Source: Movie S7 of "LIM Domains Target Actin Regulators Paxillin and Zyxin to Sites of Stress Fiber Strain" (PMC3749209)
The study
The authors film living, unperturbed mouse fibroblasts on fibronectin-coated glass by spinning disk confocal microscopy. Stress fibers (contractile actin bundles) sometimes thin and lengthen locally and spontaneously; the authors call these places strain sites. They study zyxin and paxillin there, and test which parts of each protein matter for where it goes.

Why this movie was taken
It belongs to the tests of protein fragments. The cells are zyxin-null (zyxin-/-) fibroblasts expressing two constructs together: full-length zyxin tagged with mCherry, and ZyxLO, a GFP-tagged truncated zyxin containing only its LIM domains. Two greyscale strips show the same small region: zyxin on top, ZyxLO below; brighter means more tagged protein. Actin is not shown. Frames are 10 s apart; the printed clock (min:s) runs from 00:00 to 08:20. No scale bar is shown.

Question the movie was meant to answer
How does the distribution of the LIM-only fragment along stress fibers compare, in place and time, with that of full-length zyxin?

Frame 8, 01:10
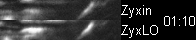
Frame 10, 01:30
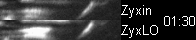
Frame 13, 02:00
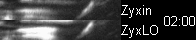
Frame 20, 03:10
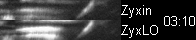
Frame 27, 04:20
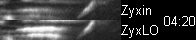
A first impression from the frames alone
The LIM-only fragment favours strained fiber over adhesions more strongly than full-length zyxin does. Seen: in the same frames the two proteins look about equally bright at the oblique plaque, zyxin is the brighter one in the dense patches (clearest late, when its compact patch persists but the ZyxLO counterpart is weak), and ZyxLO is far brighter on the strain-site strands, where it is clipped while zyxin is only moderate. The notes left relative amounts open because expression is unknown. The plaque can serve as an internal reference, though: expression level and linear display gain cancel in the ratio of strain site to plaque, and clipping of ZyxLO only makes the difference an underestimate. Inference: the two proteins share places and timing but not their partition between places. The N-terminal half of zyxin (VASP and alpha-actinin binding) may hold the full-length protein at adhesions, or removing it may free the LIM domains to bind strained actin. Nonlinear display, differing background offsets or tag and maturation effects could mimic this.

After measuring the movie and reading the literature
Zyxin's LIM fragment favours stress fibers over adhesions
In the one cell filmed with both proteins, the tail fragment of zyxin is about twice as abundant on a stress fiber, relative to a neighbouring adhesion-like plaque, as whole zyxin is; the bias is already there before the fiber is strained, so it is not shown to be a stronger response to strain.

The tests that would decide this for zyxin, namely a tag swap, matched single expression, raw data and more cells, cannot be run here. The claim rests on one cell, one strain event and one plaque.

Zyxin marks both adhesions and strained stress fibers. The reader noticed that its LIM-only fragment, ZyxLO, looks relatively too bright on the fiber when a plaque in the same frame is the reference. The pixels agree. ZyxLO/zyxin is about 1.1 on the plaque, 2.2-2.3 on the strand and 0.6-0.7 in the dense patch. ZyxLO is clipped at its peak, yet unclipped pixels agree. The strand/plaque double ratio is 1.7-2.4 over six registrations and exceeds 1.3 in 49-51 of 51 frames. Places of equal zyxin grey level differ in ZyxLO within one frame, which no monotone display curve can produce.

The wording "favours strained fiber" needs narrowing. The bias is present before the event in all six registrations. Both proteins then rise by similar factors, 5.8 and 5.0 on one strand, 3.7 and 4.3 on the other. A modest strain-specific excess remains possible because ZyxLO is clipped. Whether the ratio stays exactly constant depends on registration, and a second fiber cannot be used because its ratio moves between 1.6 and 3.1. The authors' Fig 5E shows ZyxLO falling faster than zyxin, which I do not recover consistently. Their whole-cell Fig 5C shows little difference by eye.

The nearest replicate is Movie S9, one of one, with paxillin and reversed tag colours: PaxLO/paxillin is 0.24-0.39 at adhesion-like spots and 2.4-4.7 on the strained fiber. This argues against a fixed colour effect. LIM-deleted constructs are not visibly recruited, zero of two.

Mechanism is untested. The N-terminal half may help hold zyxin at adhesions, but ZyxNT does not clearly mark them alone. A free pool richer in ZyxLO, or competition for adhesion sites, also fits.

The source paper states the shift for paxillin but says only that ZyxLO colocalized with zyxin. Its kymograph shows brighter ZyxLO; its plot is normalised to maximum. A later preprint reports isolated LIM regions as more stress-sensitive than whole proteins, zyxin excepted. Key zyxin papers could not be opened. I rate this a modest new case of a known kind.

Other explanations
1. Display, clipping, background or misregistration. For: 8-bit clipped movie, ~1 px misalignment. Against: matched-grey test, unclipped pixels, six shifts. 0.05.
2. Tag effects (maturation, bleaching). For: zyxin tags not swapped. Against: do not by themselves differ between places in one cell; S9 reversed colours, same direction. 0.05.
3. FRET quenching of GFP where mCherry-zyxin is dense. For: patch is zyxin-rich. Against: S9 would show the opposite; strand and plaque differ at equal zyxin grey. 0.07.
4. Free pool richer in ZyxLO and fiber filled from it, adhesions holding older full-length protein. For: fits fast filling. Against: bias already there before the event and still there at 08:20. Not excluded. 0.2.
5. True extra strain sensitivity of the fragment. For: ZyxLO peak is clipped, so its rise is underestimated; lower strand rises 4.3 vs 3.7. Against: pre-event bias; upper strand 5.0 vs 5.8. 0.2.
6. Competition for limited adhesion sites by full-length zyxin. Not separable here from N-terminal retention; Fig S1A (no full-length) shows strong strain sites but gives no partition number.

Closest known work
Nearest opened: PMC3749209 (source): same partition shift stated for paxillin, not for zyxin. Left as new: a measured zyxin ratio, in 1 cell.
PMC12157626 (Prickle2, passages opened): isolated LIM regions are more stress-sensitive than full-length proteins, "with the exception of Zyxin" (citing Sun 2020, Winkelman 2020); full-length Prickle2 goes to nodes, its LIM region to actin. Differs: other protein, Xenopus; no zyxin adhesion/fiber ratio in the passages read. Consistent with the similar fold rise here.
PMC11118565 (passages opened): zyxin LIM domains bind tensed actin, N-terminus recruits VASP and alpha-actinin; no partition found in the passages read.
PMC3711034 (passages opened): LIM domains and paxillin at damaged fibers; no zyxin partition found.
PMC4624954 (passages opened): full-length zyxin at adhesions, less on fibers.
Could not be opened: PMC3164133 (Uemura 2011), PMC3350550 (Hoffman 2012), PMC8684727 (Sala and Oakes 2021). Any may show the zyxin partition directly.

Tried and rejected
- Strain-specific preference: not supported as the main reading; the bias precedes the event (all six shifts).
- Second fiber as support: dropped; its ratio depends on registration (1.6-3.1).
- Faster ZyxLO loss from the patch at event onset: patch L/Z 0.80-0.83 to ~0.70 in three shifts, 0.86 to 0.77 in the fourth, late values unstable; suggestive only.
- ZyxLO offset toward the right end: best shift sits at the search edge and is confounded by clipping.
- ZyxNT adhesion targeting in S8: not above the strain site; correlation 0.55 with zyxin may be bleed-through or thickness.
- S9 oblique line as adhesion reference: too dim, its ratio goes negative.

